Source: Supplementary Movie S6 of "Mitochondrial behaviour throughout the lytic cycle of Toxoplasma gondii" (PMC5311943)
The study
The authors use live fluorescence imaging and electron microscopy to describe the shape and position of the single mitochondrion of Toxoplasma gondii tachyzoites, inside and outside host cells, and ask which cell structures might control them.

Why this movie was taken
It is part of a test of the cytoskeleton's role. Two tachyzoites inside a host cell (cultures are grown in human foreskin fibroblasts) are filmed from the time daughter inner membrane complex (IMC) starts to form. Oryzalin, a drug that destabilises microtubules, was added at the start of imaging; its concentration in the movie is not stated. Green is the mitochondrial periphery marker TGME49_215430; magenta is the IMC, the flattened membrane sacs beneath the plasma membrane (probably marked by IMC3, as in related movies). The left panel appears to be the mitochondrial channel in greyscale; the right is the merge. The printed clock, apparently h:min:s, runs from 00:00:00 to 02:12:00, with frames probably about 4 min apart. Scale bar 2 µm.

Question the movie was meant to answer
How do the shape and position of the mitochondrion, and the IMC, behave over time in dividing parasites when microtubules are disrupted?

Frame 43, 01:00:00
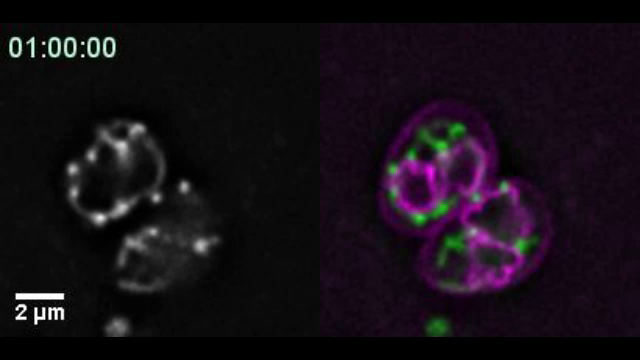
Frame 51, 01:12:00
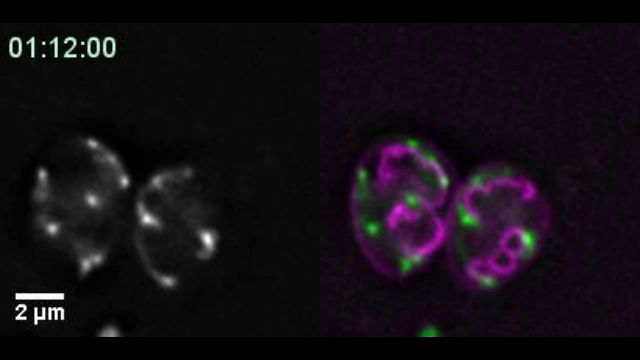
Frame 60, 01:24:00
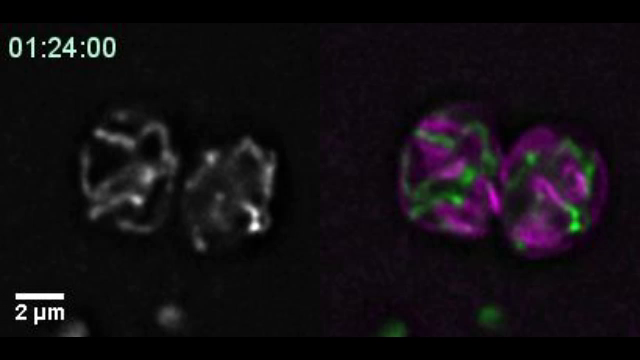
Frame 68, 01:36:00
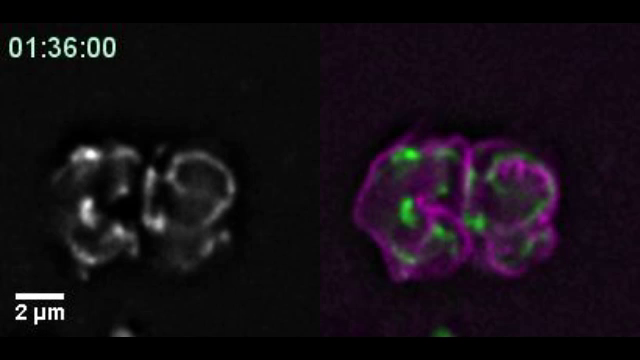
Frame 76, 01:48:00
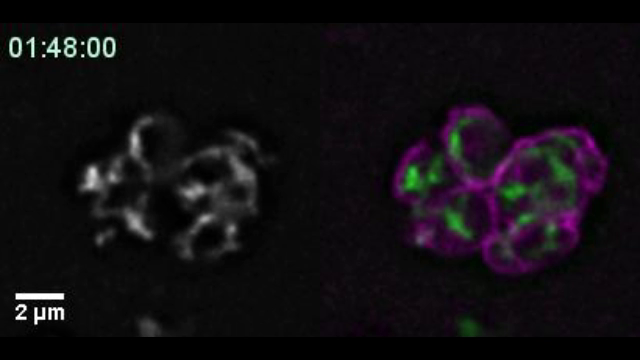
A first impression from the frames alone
Daughter IMC forms repeated scallops and pleats of about 0.5-1 µm. Seen: the sheet edge is jagged at 60 min and scalloped at 72 min, opposite a chain of two similar rings under 1 µm, and it has several inward pleats within the upper lobe at 96 min. The repeat size looks similar each time. Inference: folds of similar size could arise if a thin elastic alveolin sheet keeps gaining area inside a mother of fixed size with no microtubule ribs to draw it into a cone, so that it buckles. Alternatively, the scallops could mark the IMC's own plates and seams, or surviving short microtubules. The plane differs between times, so the repeat is an impression from three views of one cell.

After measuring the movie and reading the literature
Daughter scaffold sheets bend irregularly without microtubules
In one pair of drug-treated Toxoplasma cells, the scaffold of the new daughters was locally dented, unlike the smooth daughters of one untreated pair, but the dents were few, shallow and unevenly spaced, so a regular folding size is not shown.

Toxoplasma builds two daughters inside the mother on a scaffold of flattened sacs (the IMC), normally ribbed by microtubules. The first reader saw 0.5-1 µm scallops under oryzalin and proposed that a growing elastic sheet buckles.

What failed or could not be tested. A repeat size was not found: three measurable gaps span 0.63-2.5 µm. Fold against bud needs depth or an apical marker; seams and residual microtubules need their own markers; buckling needs area against mother volume. None exists here.

What is seen. One treated vacuole of two parasites, four single-plane images in the interval. The line is 0.28-0.46 µm wide and the picture compressed and probably upsampled, so half-micrometre detail is marginal. At 60 min the outline is crumpled with dents near threshold. At 72 min the sheet has one notch in about 4 µm, opposite two real rings of 0.87-1.05 µm. At 96 min there are two or three inward spokes, depending on radius, one strong.

Control. Dents occur in 3 of 6 treated stretches, in 2 of 2 parasites, and in 0 of 6 clean stretches from two untreated parasites in Movie S1. Matching pixel size and blur leaves the treated count at 3 of 6. Against this, the control stretches were selected, an earlier control trace gave false dents up to 0.30 µm at junctions, and it is one vacuole against one.

Meaning (inference). Loss of the ribs that shape the scaffold is the best explanation, for this vacuole. Partial or extra buds remain a serious rival: the rings are nearly the width of three untreated early buds, and a small extra profile sits on the right cell in 3 of 3 late frames.

Print. Supplementary Figure S3b shows this vacuole's IMC3 at 60 min and calls the daughters misshaped; Figure S1 shows smooth untreated ones; the text discusses only the mitochondrion. The nearest paper, PMC12421850, reports nearly 100% misshapen IMC3 buds after gamma-tubulin depletion and disordered IMC markers after oryzalin; PMC2936552 reports IMC1 sheets in oryzalin. The phenotype is known. What is left is a few extra live views of one vacuole. A 3D live series with tubulin, IMC3 and an apical marker would separate folds from buds.

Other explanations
1. Buckling at a set wavelength (first reader): about 3%. Needs regular spacing and folds scaling with area relative to mother volume. Spacing came out against it (0.63-2.5 µm, n = 3; one notch in the 72-min sheet); the scaling test cannot be run from one plane.
2. Separate or partial buds instead of folds, mainly the 72-min rings and 96-min spokes: about 35% as a contributor. For: rings (0.87-1.05 µm) are close to but narrower than the 3 untreated early buds measured (1.0-1.2 µm); a ring of about 1.3 µm (1 profile) is present at 24 min in the other parasite; a small extra profile sits on the right cell in 3 of 3 frames at 108-132 min; multiple IMC3 structures occur without tubulin acetylation. Against: a tube or fold cut across looks the same. Needs an apical marker; cannot be run. This is the first reader's own refuting case.
3. Plate seams or residual microtubules: about 10%. No marker, cannot be run; the ordered fivefold pattern is lost in oryzalin.
4. Upsampling or compression: likely for fine jaggedness at 60 min; not for the 72-min notch, rings or middle spoke.
5. Mitochondrial signal leaking into IMC: unlikely at 96 min; green is only 25-29 of 255 at the strongest spoke. It does show a small rise there, so a slight overlap is not excluded.

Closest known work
Nearest: PMC12421850 (opened, passages): 2 h gamma-tubulin depletion gives nearly 100% misshapen IMC3 buds with unchanged frequency of budding; 2 h oryzalin turns BCC0/IMC32 into unordered plaques. Same: IMC made but shapeless. Differs: fixed expansion microscopy. What is left: live 12-min snapshots of one vacuole with dents and two rings; no mechanism.
PMC2936552 (opened, passages): 0.5 µM oryzalin, 30 h, partial parasites and sheets of IMC1; its central ISP1 rings lack IMC1. Differs: long treatment, fixed.
PMC4863603 (opened, passages): loss of alpha-tubulin acetylation, multiple IMC3 structures per parasite.
PMC4134349 (opened, passages): untreated IMC, suggested to grow by expansion.
PMC2924399, PMC9360017, PMC7228768: searched inside for oryzalin, no match. The classic oryzalin papers did not appear in this search, so earlier descriptions there are unchecked.

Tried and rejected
Curvature peaks as fold markers: unstable at sharp turns. First control tracing: dents up to 0.30 µm at spurs and junctions; repeated on clean stretches with points snapped to the ridge, which is a selection. A 0.16-0.19 µm dent in the left parasite's lower sheet at 72 min crosses a probable path jump and was not counted. Line tracing mostly misses the 96-min spokes, so they were measured along an arc. Pixel size and blur matching did not remove the dents. S5 and S7 set aside as controls.

